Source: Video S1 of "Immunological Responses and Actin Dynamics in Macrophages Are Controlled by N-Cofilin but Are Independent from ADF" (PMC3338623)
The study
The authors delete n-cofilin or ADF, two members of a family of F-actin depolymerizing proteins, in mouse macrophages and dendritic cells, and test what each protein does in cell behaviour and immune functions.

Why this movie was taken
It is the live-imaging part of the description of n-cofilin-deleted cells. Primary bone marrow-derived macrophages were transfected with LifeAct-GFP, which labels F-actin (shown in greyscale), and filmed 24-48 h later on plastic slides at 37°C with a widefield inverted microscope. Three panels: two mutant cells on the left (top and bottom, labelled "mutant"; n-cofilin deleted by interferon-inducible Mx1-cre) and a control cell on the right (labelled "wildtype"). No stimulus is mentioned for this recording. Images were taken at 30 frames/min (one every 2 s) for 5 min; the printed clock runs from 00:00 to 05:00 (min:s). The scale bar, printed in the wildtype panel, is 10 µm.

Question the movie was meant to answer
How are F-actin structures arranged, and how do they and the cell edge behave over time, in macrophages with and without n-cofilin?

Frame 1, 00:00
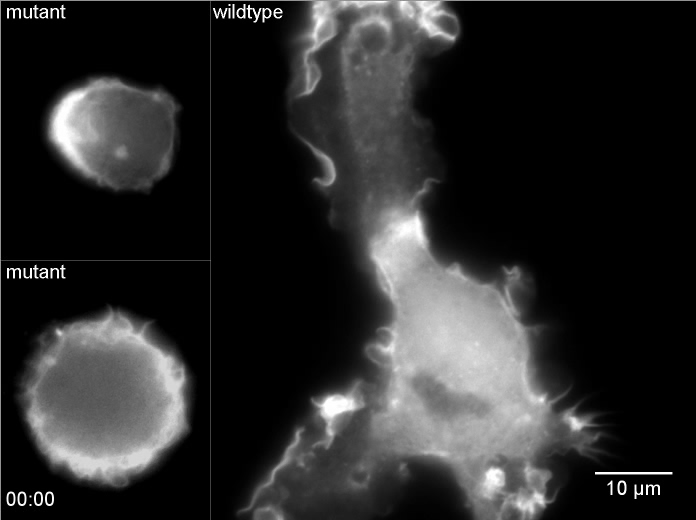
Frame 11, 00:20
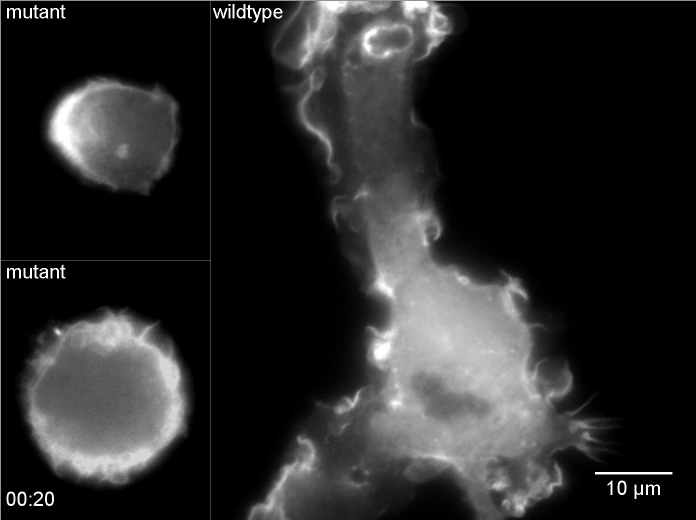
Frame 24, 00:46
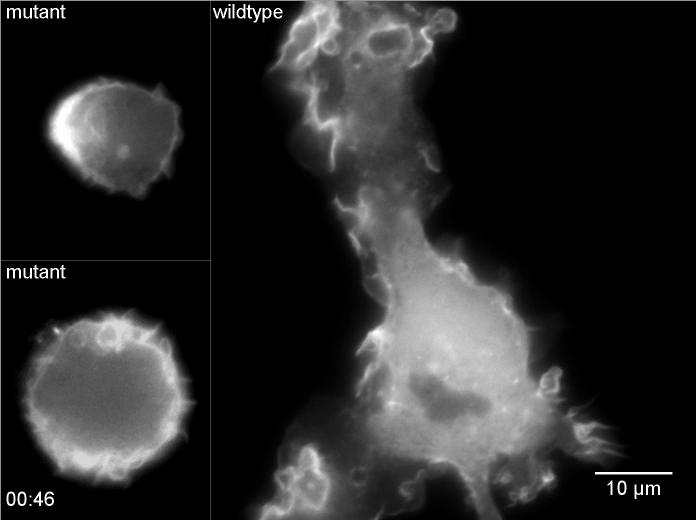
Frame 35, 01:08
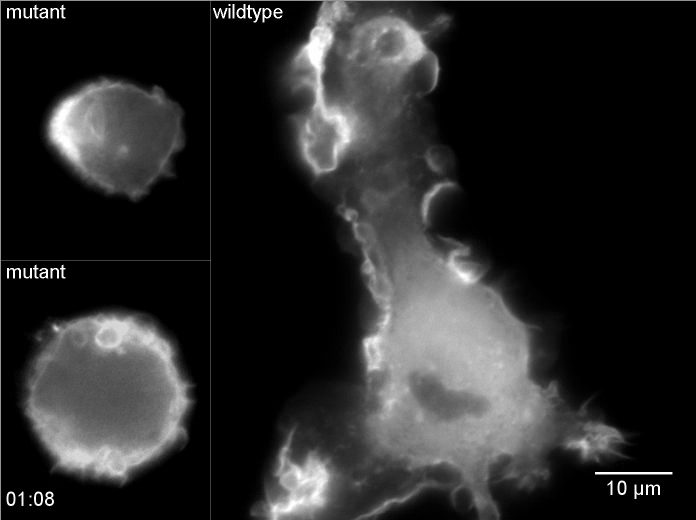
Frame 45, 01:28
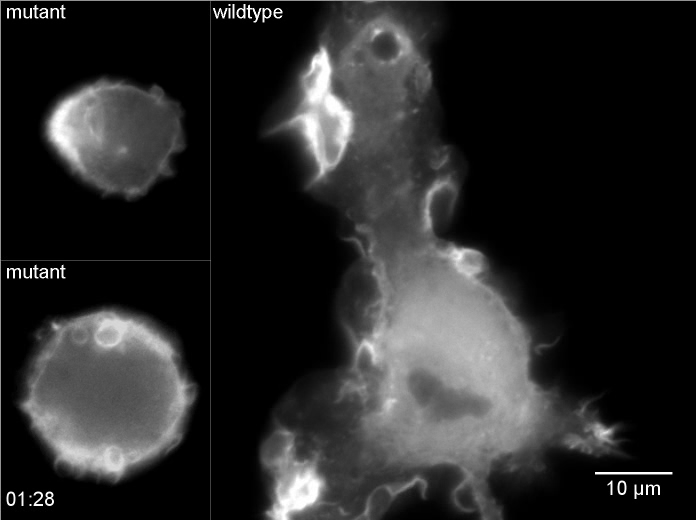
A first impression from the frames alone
Probable vacuole fusion followed by two F-actin coat pulses on the same organelle. Seen: two dark spaces lie side by side, the partition is lost, and F-actin spots mark the junction. A coat then wraps the dumbbell-shaped space, peaks near frame 17, clears, returns more weakly near frame 33 and clears again, leaving a round dark vacuole. Established: transient, repeated actin shells (flashes) are known on macrophage phagosomes. Inference: fusion, through membrane tension or a lipid change, may trigger the first pulse. The weaker second pulse about 30 s later would fit an excitable, damped assembly response on a macropinosome-like vacuole with no particle stimulus.

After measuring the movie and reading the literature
Two vacuoles merge, then actin wraps them twice
In one control macrophage, two vacuoles appear to join, a bright actin coat wraps the joined pair, and the pair stays dumbbell-shaped until that coat dissolves, after which it rounds up and receives a weaker second coat.

This rests on one event in one cell. No marker proves fusion, and cause cannot be tested here: that needs many fusions, many non-fusing vacuoles, a fluid or membrane label and actin inhibition. Two checks that could be run weakened the causal reading. At 2 s per frame, the coat's first rise and the opening of the partition fall in the same step, and one wall was already brightening. One of two nearby non-fusing vacuoles carried a weak actin ring early in the movie, about a third as strong.

The observation itself holds. Two dark spaces lie side by side at the upper end of the control macrophage, parted by an actin-bright wall 33-50 grey levels above the lumens; by frame 8 that wall is gone. A strong coat then covers the joined outline. It rises first at the far pole of the left lobe, its upper wall and one cusp, and reaches the right lobe about 6 s later. The peak is clipped, so its exact frame is unknown. Strong coats were seen at 1 of 1 apparent fusions, on 0 of 2 non-fusing vacuoles, and not again on the merged vacuole in the 105 frames from frame 46.

While coated, the pair stays a dumbbell. Its neck narrows and reopens at the lumen, the wall ridge and the outer coat edge, so this is not just a thicker coat, although the left lobe's outer edge shrinks a little too. The body approaches round at frame 26, as the coat has gone. That the coat holds the shape is inference.

A second, beaded coat at about frames 30-35 is real on the three readable sides, where adjoining cytoplasm stays nearly flat; a folding lamella hides the fourth. The vacuole is not then quiet: a bright patch moves about 130° round the rim from frame 40. Two peaks do not show an excitable system.

Registration, focus and brightness artefacts are unlikely. Videos S2 and S3 carry no actin label, so repetition is untestable.

The paper uses this movie for edge dynamics; its montage starts at 01:18, after the event, and the other figures viewed do not show it. Transient actin at the far ends of fusing endosomes is known in mouse endoderm, and repeated shells with moving waves are known on macrophage phagosomes. What remains new is one example in which rounding waits for a whole-outline coat to leave, where endoderm actin is reported to speed rounding. It is a new case of a known kind.

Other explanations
1. One lobed vacuole or overlapping spaces, no fusion (about 12%). For: widefield, no membrane marker, right space slit-like at f1-3. Against: strong partition lost in 4-6 s, then one round body.
2. A nascent macropinosome still carrying uptake actin that joins the older vacuole (about 35%, compatible with fusion). For: right space rounds up beside a ruffling edge; actin-coated new macropinosomes are known. Against: strongest early coat is at the far pole of the older lobe.
3. Actin flash coinciding with, or preceding and aiding, fusion (about 40%). For: n = 1; onset and opening fall in the same frame step; upper left wall was rising already; a non-fusing vacuole has a weak ring; flashes without vacuole fusion are known. Against: strong coat 1 of 1 at fusion, 0 of 2 non-fusing vacuoles, and none in the following 105 frames on the same vacuole.
4. Second pulse is only the folding lamella (about 20%). For: the right side and the lumen brighten with it; a ring-minus-surround measure looked regional. Against: left, top and bottom walls gain contrast while adjoining cytoplasm is nearly flat.
5. Focus, bleaching, splice or display artefact (<3%): checks. Clipping does affect the peak.

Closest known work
PMC11498936 (opened): nearest. Mouse visceral endoderm late endosomes fusing with each other gain EGFP-actin transiently after pore formation, at the ends opposite the docking site, during rounding; Arp3 likewise; fusion completes in 20-30 s. Same: transient actin rise at endocytic fusion, with an early strong signal at a far pole. Differs: cell type; theirs is polar and helps fast rounding. Left as new: a coat round the whole outline with neck narrowing and rounding only as it goes (1 event), and a weaker second pulse, not described in the passages read. Total times are similar (here about 40 s).
PMC2920849 (opened): repeated actin flashes and moving actin waves on Cryptococcus phagosomes in macrophages, often after membrane permeabilisation. Same: repeated shells, moving patches. Differs: live particle, no vacuole-vacuole fusion.
PMC8590015 (opened): new macropinosomes carry an actin coat, are squeezed, and cannot fuse with each other until after that phase. Differs: coat before fusion.
Abstracts only: PMC6700138, PMC4359923, PMC4686765 (actin coats on secretory vesicles after fusion with the plasma membrane); PMC8654373 and PMC7744523, endosomal or phagosomal actin impeding fusion.

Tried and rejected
Automatic lumen outline failed at f8-9, f17-19 and f31-33; ridge distances at fixed columns failed after about f25 as the vacuole moved. A first track of the lower-left vacuole drifted off the cell and was redone with a tighter search. Ring-minus-surround hid the second pulse; sector measures showed it. 'Fusion first, coat second' was dropped as a resolved order after a check. Other coated rings in the control cell look like ruffle-derived cups at the thin margin, judged by eye. The lower mutant cell has ringed vacuoles whose actin lasts minutes, with no fusion to compare.

